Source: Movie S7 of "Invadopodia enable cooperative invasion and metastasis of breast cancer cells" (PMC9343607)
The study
The authors mix two isogenic mouse breast cancer cell lines, 4T1 (metastatic in mice) and 67NR (non-metastatic), in 3D spheroids, and study how the cells move, arrange themselves and invade, and what adhesion and matrix degradation contribute.

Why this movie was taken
It is part of a test of the surrounding matrix. A mixed spheroid (about one 4T1 cell to 50 67NR cells) was embedded in agarose, to which cells do not adhere, instead of collagen I. Only 4T1 cells, labelled with the fluorescent protein mScarlet (shown in gray), are visible; the 67NR-GFP cells are present but not shown. Single panel, confocal, 10X objective. Magenta circles and short coloured lines are overlays from cell tracking; representative trajectories are shown. Recording began about 10 h after embedding; the printed clock (hh:mm) runs from 00:00 to 44:00. Methods give 10 or 20 min intervals. Scale bar 100 µm.

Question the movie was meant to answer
Without an adhesive matrix around the spheroid, how do 4T1 cells move, and where are they relative to its edge and core over time?

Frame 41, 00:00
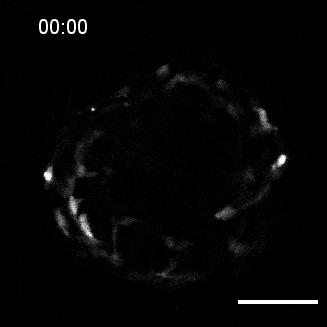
A mixed tumour spheroid, about 300 µm across, holds a few 4T1 cells among an unseen majority of 67NR cells. The dark interior is therefore mostly unlabelled tissue, not empty space. Cells in such an aggregate hold together through cell-cell contacts and any matrix they deposit, and can move by changing neighbours. At the surface, collagen I would normally also give integrins a foothold for traction. Agarose confines the spheroid but offers no such ligands and is not a substrate for the cells' collagen-degrading proteases. The experiment thus asks whether 4T1 cells can still move, and whether they still gather at the edge, when only neighbours and cell-made matrix provide grip.

About 10 h after embedding, most detectable 4T1 cells already lie in the outer layers, many elongated along the boundary, and none has clearly invaded the agarose. Others sit further in, and some send thin or bent extensions inward, probably squeezed between 67NR cells. Those shapes suggest motile cells, but one frame cannot show movement. The nearly signal-free centre suggests few 4T1 cells there, although signal loss at depth could hide some. Because filming began late, this peripheral bias could reflect earlier sorting or how the spheroid formed; the coming hours will show whether it persists.

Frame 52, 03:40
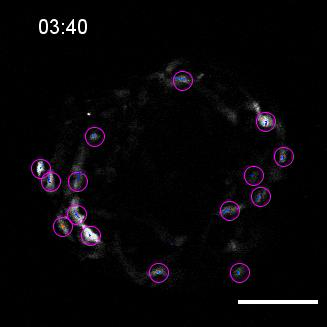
The 4T1 cells are motile but mostly local: over almost four hours they reshape far more than they travel. The two bright neighbours in one flank of the outer layer shift only about 10–15 µm, roughly a cell length, along the boundary, mostly in the first two hours. They shorten and round up, with a thin strand still between them. Inward extensions change faster: a bent process below the pair loses its inward arm by 01:20, while its stem persists and lengthens into a bowed strand. A short side branch on a neighbouring elongated cell stays in place, so only some extensions withdraw. This fits cells probing between 67NR neighbours and retracting, probably through actin turnover and contraction, though cells could also tilt out of the optical section.

At the outer edge, one compact cell extends along the rim at 01:20 and is replaced by two adjacent bodies at 02:00. Division is plausible, but a neighbour entering focus could look the same. Tracked cells remain in the outer layers, the core stays nearly signal-free, and none invades the agarose. The peripheral bias has so far persisted without adhesive matrix outside.

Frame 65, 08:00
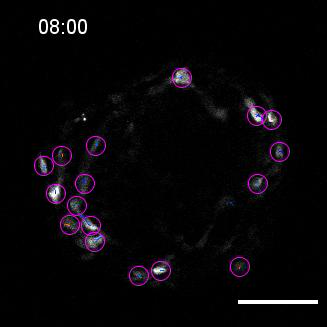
The 4T1 cells now drift inward as well as along their layers: most tracked cells move about 4–10 µm nearer the centre, on both flanks. The outline traced by the rim cells does not shrink, so this is movement between layers rather than compaction. Nearly all cells also share a slow turn of about 2° or slightly more, which accounts for part of their travel along the boundary.

In the bright flank pair, the strand joining the cells is gone by 05:00. The cell behind advances only about 8 µm in three hours, then covers roughly 15 µm between 06:40 and 08:00, toward its partner and inward. Such stop-and-go travel fits cells waiting for neighbours or cell-made matrix to yield, probably gripping them in place of collagen.

At the outer edge, the two adjacent bodies separate from about 20 to nearly 40 µm, mainly after 05:00, as one moves along the rim and inward. Daughters parting remains possible, but so do unrelated neighbours. On the opposite flank, a bright cell stretches along the boundary until 06:40; by 07:20 a separate compact body lies where its extension was, so division or a second cell entering focus could explain it.

A faint, bent process also lengthens in an inner layer from 06:40. The core remains nearly signal-free and no cell enters the agarose.

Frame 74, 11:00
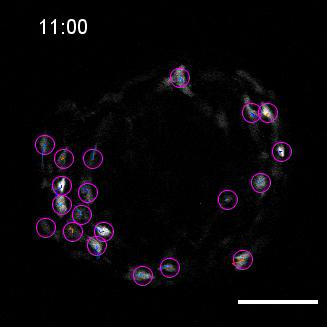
The 4T1 cells slide past one another while the tissue as a whole turns slowly. Most tracked cells, at the rim and deeper, shift a few µm up to about 15 µm the same way round, and the labelled pattern turns by about 2°, or some 5 µm at the rim. One rim cell instead travels about 26 µm against them, fastest after 09:20, passing a cell deeper in the same flank that covers about 17 µm with the turn. The turn explains part of the deeper cell's path, but the rim cell must be exchanging neighbours. Such slow turning is plausible where agarose gives no adhesive anchor, although what drives it is not shown.

In the bright flank pair, the outer cell moves roughly 20 µm away from its partner by 10:00, then returns most of that distance within an hour. This back-and-forth probably reflects weak traction, a yielding contact or a tether pulling it back; which one is unresolved.

On the same flank, one large, bright cell sends a process along the layer at 09:20 and is replaced by two touching bodies by 10:00. Division is possible, but no clear mitotic rounding precedes it, so overlapping cells may have separated.

The long inner process fades, leaving a compact body, probably by retraction or tilting out of focus. The core stays nearly signal-free, with no clear invasion.

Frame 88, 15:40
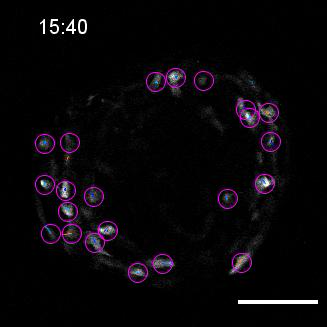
The 4T1 cells mostly change shape and polarity more than place, but those that do move tend to go inward: about half of the tracked cells end 3–11 µm nearer the centre and almost none moves outward. One rim cell crawls steadily at roughly 4 µm per hour, about 15 µm along the boundary and 11 µm inward, so it is leaving the outermost layer rather than following it. The slow shared turn has nearly stopped.

Elsewhere, a cell in a touching pair points a process one way along its layer until 14:00 and then loses it, while a thin tail appears at its other side by 15:40. Protrusion may have switched ends, but a second cell entering focus beside it would look the same. Another rim cell stretches along the boundary from 11:40 with almost no net advance.

In one flank an inner cell elongates at 11:40 and two touching bodies replace it by 12:40. At the rim, a cell's side arm thickens by 14:00 and reads as a separate body about 25 µm away by 15:00. Division or previously overlapping cells remain possible in both.

One deeper cell is nearly stationary, the core stays almost signal-free, and no cell clearly enters the agarose.

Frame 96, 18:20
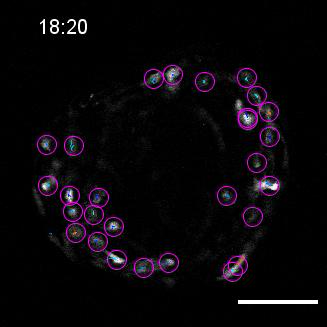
The 4T1 cells keep working inward, and part of their motion is now shared. Several cells in the crowded flank shift about 5–9 µm inward together, while those along the neighbouring lower rim slide and move in by a similar distance. The outline traced by rim cells does not shrink, which argues against compaction of the tissue, and the labelled pattern turns by less than 1°. A regional rearrangement carried partly by 67NR cells is more likely. It adds to a slow drift: one cell tracked from the rim since the start now lies about 45 µm deep, and one of the original bright pair about 55 µm.

Individual activity persists. The bright cell in the opposite flank sends a process outward by 16:40, and by 18:00 most of its signal has followed, suggesting protrusion then contraction across the layers. A faint inner cell thins and lengthens to roughly 55 µm, parallel to the boundary, probably squeezed between 67NR cells.

The thin tail beside the touching pair becomes a bright, spindle-shaped body, most likely a second cell moving into focus. The deeper cell barely moves, the core stays nearly signal-free, and no cell clearly enters the agarose.

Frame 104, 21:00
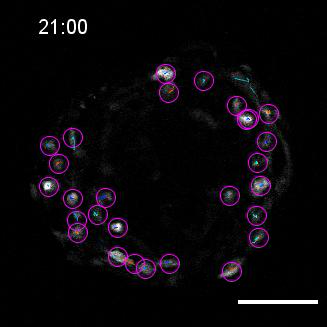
The 4T1 cells mainly retract and round up this time, with little net travel. In the bright flank cell that moved outward by 18:00, the outer end dims by 19:20 and the body rounds about 10 µm further inward. The excursion I described at 18:20 was therefore largely undone, probably by cortical contraction when the front found no lasting grip. The long inner cell also shortens from roughly 55 to 35 µm, mostly by losing the end nearer the flank's middle while its other end advances only slightly. This fits rear retraction between 67NR cells, although tilting could contribute.

At the lower rim, an elongated bright body becomes two adjacent ones by 20:40. A nearby tracked cell had apparently converged on it by 19:40, making separation of overlapping cells more likely than division.

A faint, thin crescent becomes clearer outside the tracked cells. It follows the boundary, suggesting a flattened surface cell confined by agarose rather than invasion. The core remains nearly signal-free.

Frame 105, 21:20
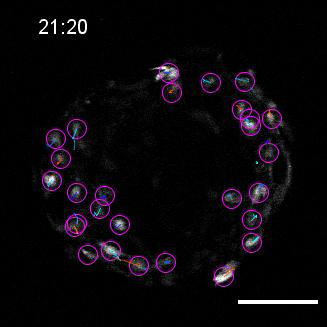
The whole spheroid is displaced in a single step, turning by about 3.5° within 20 minutes, so most of this displacement is shared rather than crawling. 4T1 cells on opposite flanks move in opposite directions while those along the top and bottom rims also move oppositely, all in the same rotational sense. Rim cells shift roughly 7–14 µm and several deeper ones only about 4–5 µm, as turning around the core predicts. The step is far faster than steady crawling and reverses the slow turn of the first 11 hours.

The total signal also rises by about 12% at once, and a second agarose spheroid of the same study, shown with the same clock, jumps, changes section and brightens at the same time point. A disturbance of the sample or refocusing is therefore much more likely than a slip driven by the cells' own forces, although weak anchorage in agarose may have made the spheroid easy to shift.

A spindle-shaped cell becomes distinct at the lower rim where rotation would carry a faint patch, suggesting it entered focus. A nearby track running against the turn probably links two different cells, so I would not read it as migration. The 4T1 cells remain peripheral, the core nearly signal-free, and none clearly invades.

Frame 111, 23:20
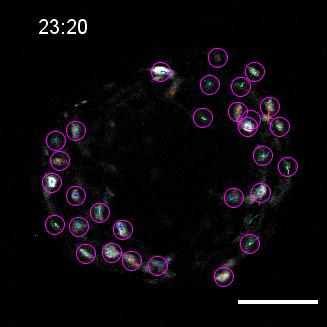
The spheroid neither keeps turning nor springs back, and individual crawling dominates again. That fits a single displacement from outside better than a turn driven by the cells. Most cells of one flank shift only 2–3 µm in two hours, while the bright top-rim cell creeps about 10 µm along the boundary. Two neighbouring lower-rim cells also travel roughly 10 µm, but the other way round, so a shared turn cannot explain both.

In the crowded flank, one elongated rim cell resolves by 22:40–23:00 into two bodies nearly 30 µm apart. A separate bright patch already lay beside it at 21:20, so uncovering of overlapping cells fits better than division; the long track there is probably a jump between them.

The flattened surface crescent fades and breaks up from 22:00, through retraction or loss of focus, and the bright cell at the lower rim shortens. New tracking circles mostly mark faint patches already present, not arrivals. The 4T1 cells stay peripheral, without clear invasion.

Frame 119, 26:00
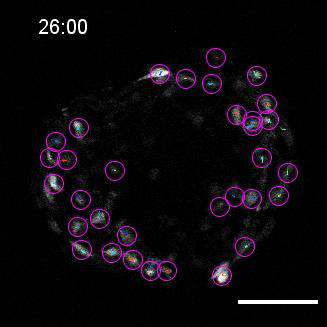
The 4T1 cells keep making local moves in the outer layers, and one draws diagonally inward between its neighbours. In the crowded flank, a bright cell moves about 13 µm, roughly 9 µm of it toward the centre and the rest along the layer, mostly before 25:00, and its signal weakens. A thin strand is left behind it at 24:20–25:00, as if the rear were still attached while the body contracted forward. A faint cell in the opposite flank also shifts about 9 µm inward.

Several abrupt changes then cluster between 25:00 and 25:40. Another bright cell in that crowded flank dims sharply, an outermost compact cell gives way to a faint arc along the boundary, and the top-rim cell gains a tapered process along the rim, nearly 20 µm long, while its body barely moves. The process probably reflects protrusion, but the near-simultaneous timing makes slight tilting of the spheroid through the optical section a real alternative, especially for the dimming.

New tracked bodies at the lower rim and opposite flank probably reflect overlapping cells separating. The core is not wholly empty, since a faint patch persists near its centre, but bright cells remain peripheral and none clearly invades.

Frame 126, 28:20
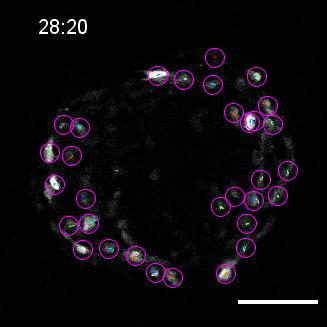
Two 4T1 cells move outward in sequence through one flank, so the inner layers are still exchanging positions with the rim. The inner cell moves about 15 µm toward the boundary, roughly 6 µm per hour, as its outer neighbour shifts about 10 µm the same way and becomes faint and smeared beside a thin rim strand. Either could be yielding to the other, but unseen 67NR cells may be pushing both.

Nearby, a compact inner cell narrows into a strand roughly 30 µm long, probably squeezed between 67NR cells or tilting out of the section. The top-rim cell loses most of its tapered process and becomes a thick bar with only about 3 µm net movement, fitting a failed probe.

Compact cells in both flanks brighten with little travel. Rounding can concentrate fluorescence, but return into focus is as likely, which supports tilt for some of the changes at 25:00–25:40. The bright cells remain peripheral and none clearly invades the agarose.

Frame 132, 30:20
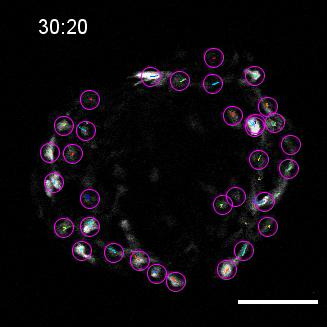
The top-rim 4T1 cell now completes a crawling step: protrusion first, body afterward. Its front advances about 15 µm along the boundary, mostly by 29:00, while the body stays put, then the body follows by roughly 9 µm after 29:20. By 30:20 the front is forked. This fits an actin-driven front that finds some grip, probably on neighbours or cell-made matrix, before the cell body contracts forward. The lost process at 28:20 was therefore a pause in advance along this direction rather than a lasting failure.

In the crowded flank, a bright, slanted body emerges at the outer side of a cell from 29:20 and nearly meets a rim cell that is stretching into a long arc. Since a dim patch remains behind, a second cell entering focus is as likely as 13 µm of outward crawling.

Several lower-rim cells slide 6–8 µm the same way, but bright cells in the opposite flank hold position, arguing against whole-spheroid rotation. The bright cells stay peripheral and none clearly invades.

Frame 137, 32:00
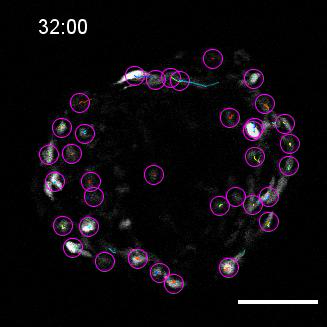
The top-rim 4T1 cell makes its fastest crawl so far, about 20 µm along the boundary in 100 minutes (roughly 12 µm per hour). Its fork resolves into a dominant tapered front, with only a fine side prong left, and the front runs ahead mainly until 31:00–31:20 before pausing while the body keeps coming. The front bends with the boundary, so the spheroid surface probably guides it, with grip from neighbours or cell-made matrix. Fainter bodies behind move the same way, perhaps along the same path, but the longest trailing track, about 40 µm, follows very weak signal.

A bright lower-flank cell moves about 12 µm along the rim in the opposite rotational sense, trailing a tail, which argues against whole-spheroid turning.

In the crowded flank, the slanted body and the dim patch behind it are now tracked separately, favouring two cells. The central patch barely moves; its new circle is not an arrival. No cell clearly invades the agarose.

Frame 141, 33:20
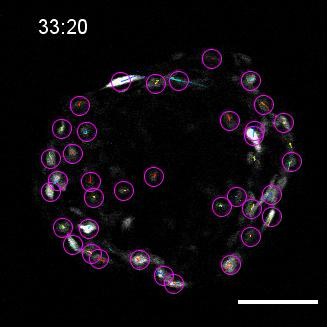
The leading top-rim 4T1 cell takes another step along the boundary, and this time it stretches into a thin spindle. Its front advances nearly 20 µm by 33:00, then stalls. The body covers about 18 µm over 80 minutes, almost half of that in the last 20, while the rear lags and the cell lengthens. The side prong disappears, leaving a single front and a tapered rear. This fits one dominant protrusion pulling against a rear that still grips, probably on neighbours or cell-made matrix. The nearest body behind hardly advances and a gap opens, which weakens my suggestion of following along the same path.

In the lower crowded flank, the tail I assigned to the crawling cell at 32:00 is now tracked as a separate body, so it may have been another cell. Across the spheroid, a lower-rim cell loses its process while its body shifts about 5 µm that way, and a bright inner cell extends a short process along its layer by 33:20. No cell clearly invades the agarose.

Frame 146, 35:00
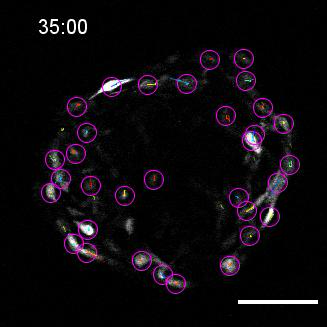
The leading top-rim 4T1 cell repeats its crawling cycle along the boundary. A fine front reaches almost 20 µm ahead, mostly by 33:40, then holds next to a fainter neighbour. The body keeps coming at about 7 µm per hour, and the rear draws up mainly before 34:00. This fits protrusion, grip on neighbours or cell-made matrix, then contraction; the neighbour may be what stalls the front. The cell behind now advances about 10 µm the same way, so following along a shared path is possible again, although the next cell back moves in the opposite direction.

Deeper, the bright inner cell starts a similar step. Its process broadens along the layer while the original end dims, so that by about 34:40 more of its signal lies at the front than at the rear.

On the same side as that inner cell, a rim cell moves about 17 µm along the boundary, the same way round as the top-rim cell. By 35:00 it trails two strands, one toward a bright, nearly stationary neighbour and one inward. They could be stretched tails still adhering or parts of other cells coming into focus.

Several faint inner cells drift 4–7 µm together, probably carried by 67NR rearrangement. No cell clearly invades.

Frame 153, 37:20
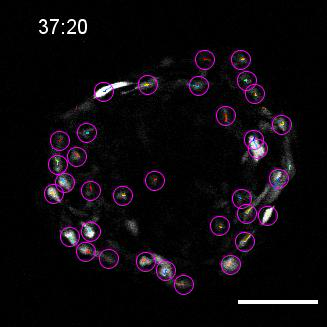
The leading top-rim 4T1 cell keeps advancing, but more slowly and with its shape reversed. The body moves about 12 µm along the boundary (roughly 5 µm per hour). Its thin front persists until about 37:00, then disappears, leaving a blunt end ahead and a thick, lagging rear. The front probably retracted or was absorbed as the body arrived, although it may also have left focus. The cell behind stalls, while the next one back continues about 16 µm the opposite way, which again weakens a shared path.

The bright inner cell shifts most of its body into its own process. The front fills into a broad body by 37:20 as the rear dims, while their combined signal hardly changes, so one cell pouring forward along its layer fits better than a second cell arriving. It is still followed by two tracking circles, so overlap is not excluded. The cell stays roughly 50 µm below the surface, showing that crawling does not need the tissue boundary.

Other cells move about 4–10 µm along the boundary in both senses, and the labelled pattern turns by only about 0.5°, so whole-spheroid turning contributes little. A faint arc along the right rim becomes clear, fitting a flattened surface cell or refocusing. No cell clearly invades.

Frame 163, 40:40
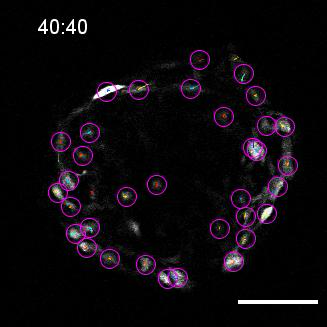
The leading top-rim 4T1 cell stalls, ending its run of crawling steps. Its body shows almost no net advance in over three hours and tapers at both ends, while a thin strand beyond the former front may be a new probe or a neighbour in focus. The two cells behind advance about 7–10 µm toward it, mostly after 39:00. Following is possible again, but a shared shift of that rim would look similar.

On the left flank, cells move about 4–8 µm inward without a matching inward shift opposite, continuing the slow passage of some rim cells into deeper layers; local rearrangement or slight drift could contribute. A roughly 25 µm strand trailing inward from a rim cell there becomes a compact, separate body, so it was probably a second cell or a retracting tail.

A bright lower-rim cell shifts about 10 µm outward and appears as two adjoining bodies by 40:40. A neighbour was already beside it, favouring overlap over division. The bright inner cell rounds into one compact body at its new position, with its former rear end now dim, as expected if the rear has been drawn in after the body moved. No cell clearly invades.

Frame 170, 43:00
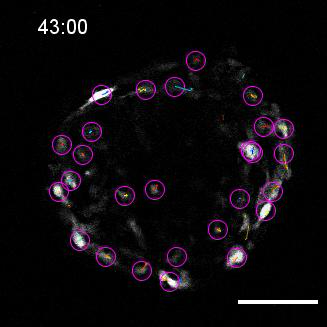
The leading top-rim 4T1 cell ends its stall and advances about 7 µm further along the boundary, almost all after 42:20. The thin strand ahead of it becomes continuous with its body, so it was probably this cell's own probe, now followed by contraction. The cell behind moves about 9 µm away, weakening a shared path; the next one's apparent jump leaves faint signal at its old position, so it probably links two patches.

Deeper, a compact 4T1 cell stretches into a narrow strand nearly 40 µm long, probably squeezed between 67NR cells. In the lower crowded flank, a rim cell closes about 8 µm on its bright neighbour, while two dim inner bodies give way to one forked strand.

The lower-rim pair separates by 41:00, supporting overlap; the brighter cell elongates sharply by 42:40 as the other dims. Since several changes cluster after 42:20, slight tilt may contribute. No cell clearly invades the agarose.

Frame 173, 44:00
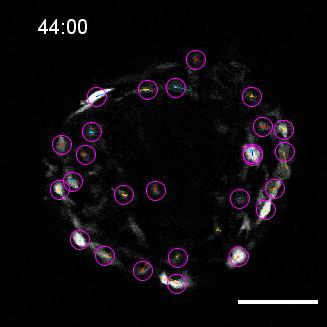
The 4T1 cells end the recording still moving in short steps within the outer layers. The leading top-rim cell crawls about 6 µm further along the boundary, and its thin front thickens as the body arrives, supporting protrusion followed by contraction. The bright lower-rim cell shifts about 9 µm toward its dim neighbour, leaving a compact bright piece behind, joined by a narrow neck. A rear that still grips is plausible, as is a second overlapping cell. In the lower crowded flank, the rim cell that had approached its bright neighbour moves about 5 µm back along the boundary, partly undoing the approach. The deeper narrow strand persists, so its elongation was not a momentary flicker.

Over 44 hours, most 4T1 signal stays in the outer layers and none clearly invades, but individual cells do not all hold the edge: several tracked from the rim end 25–45 µm nearer the centre. Motility therefore does not require adhesive matrix outside, and neighbours or cell-made matrix probably provide grip; retention at the very edge, by contrast, is leaky here. How the peripheral bias arose remains unseen, and dimming at depth may hide core cells.

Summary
The spheroid behaves as a crowded tissue in which 4T1 cells move between 67NR neighbours while agarose confines them. Their grip must come from neighbours, cell-made matrix or confinement; the movie does not show which. At 00:00 most bright 4T1 cells already lay in the outer layers. Over the first 11 hours the labelled tissue turned slowly by about 5–6°, cells slid past one another, and from about 04:00 many rim cells began drifting inward at 1–2 µm per hour. By 18:20 some lay 45–55 µm deep, although the outline had not shrunk. The sudden reverse turn at 21:20 was probably a disturbance of the sample or focus. From 24:00 to 30:00 some cells moved inward and others outward. From about 29:00 one top-rim cell crawled along the boundary in repeated steps, its front extending before its body followed. It peaked near 12 µm per hour by 32:00, stalled around 37:20–40:40, and resumed after 42:20. Between 33:00 and 38:00 a bright cell about 50 µm deep made a similar step along an inner layer. At 44:00 bright cells remained mainly in the outer layers, without clear invasion.

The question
The movie answers this partly. Without adhesive matrix outside, 4T1 cells stay motile, mostly in short, stop-and-go moves. As a population they remain near the periphery from 00:00 to 44:00, with little signal deeper than 80 µm. Individually, many leave the edge: of 27 cells tracked for at least 12 hours from within 25 µm of the surface, 13 ended more than 10 µm nearer the centre and 4 more than 10 µm further out. The largest inward shifts were about 25–45 µm. The share of signal 40–80 µm deep rose from about 18% to 25%, while the outermost 20 µm held 38% at first, 29% near 21:00 and 40% at the end. So the edge stays occupied but does not hold its cells permanently. How the initial bias arose is unseen, because it preceded recording. A second agarose spheroid of the study has more labelled cells in its core, so the nearly empty core here should not be generalised. Signal loss at depth, one optical section and hidden 67NR cells limit the core reading, and the effect of collagen cannot be judged from this movie alone.

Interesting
1. One top-rim cell travelled roughly 85 µm along the boundary between 26:00 and 44:00, and an inner cell moved about 30 µm between 30:00 and 38:00 by shifting its body into a process. Crawling therefore does not need the tissue surface; the source of grip is a guess. In culture 4T1 cells express E-cadherin, while 67NR cells lack it and express N-cadherin [PMC11391819], so contacts between the two may be weak or use other molecules. Fibronectin and laminin staining, integrin or cadherin blocking, and myosin inhibition would test this.

2. Several rim cells moved slowly inward while the outline did not shrink. Weak holding at a non-adhesive surface would explain it, as would passive carriage by rearranging 67NR cells. I am fairly confident of the movement, not of its cause. Tracking both cell types in whole volumes, in agarose with and without added adhesion ligands, would separate these.

3. The region outlined by 4T1 cells widened little, from about 295 to 315 µm, and no division was unambiguous. Solid stress in agarose inhibits growth of other spheroids [PMC2364140], and may do so here, but hidden 67NR cells, focus and cell death leave this weakly supported. A whole-volume movie with a nuclear or cell-cycle reporter, a death marker and agarose of different stiffness would test it.

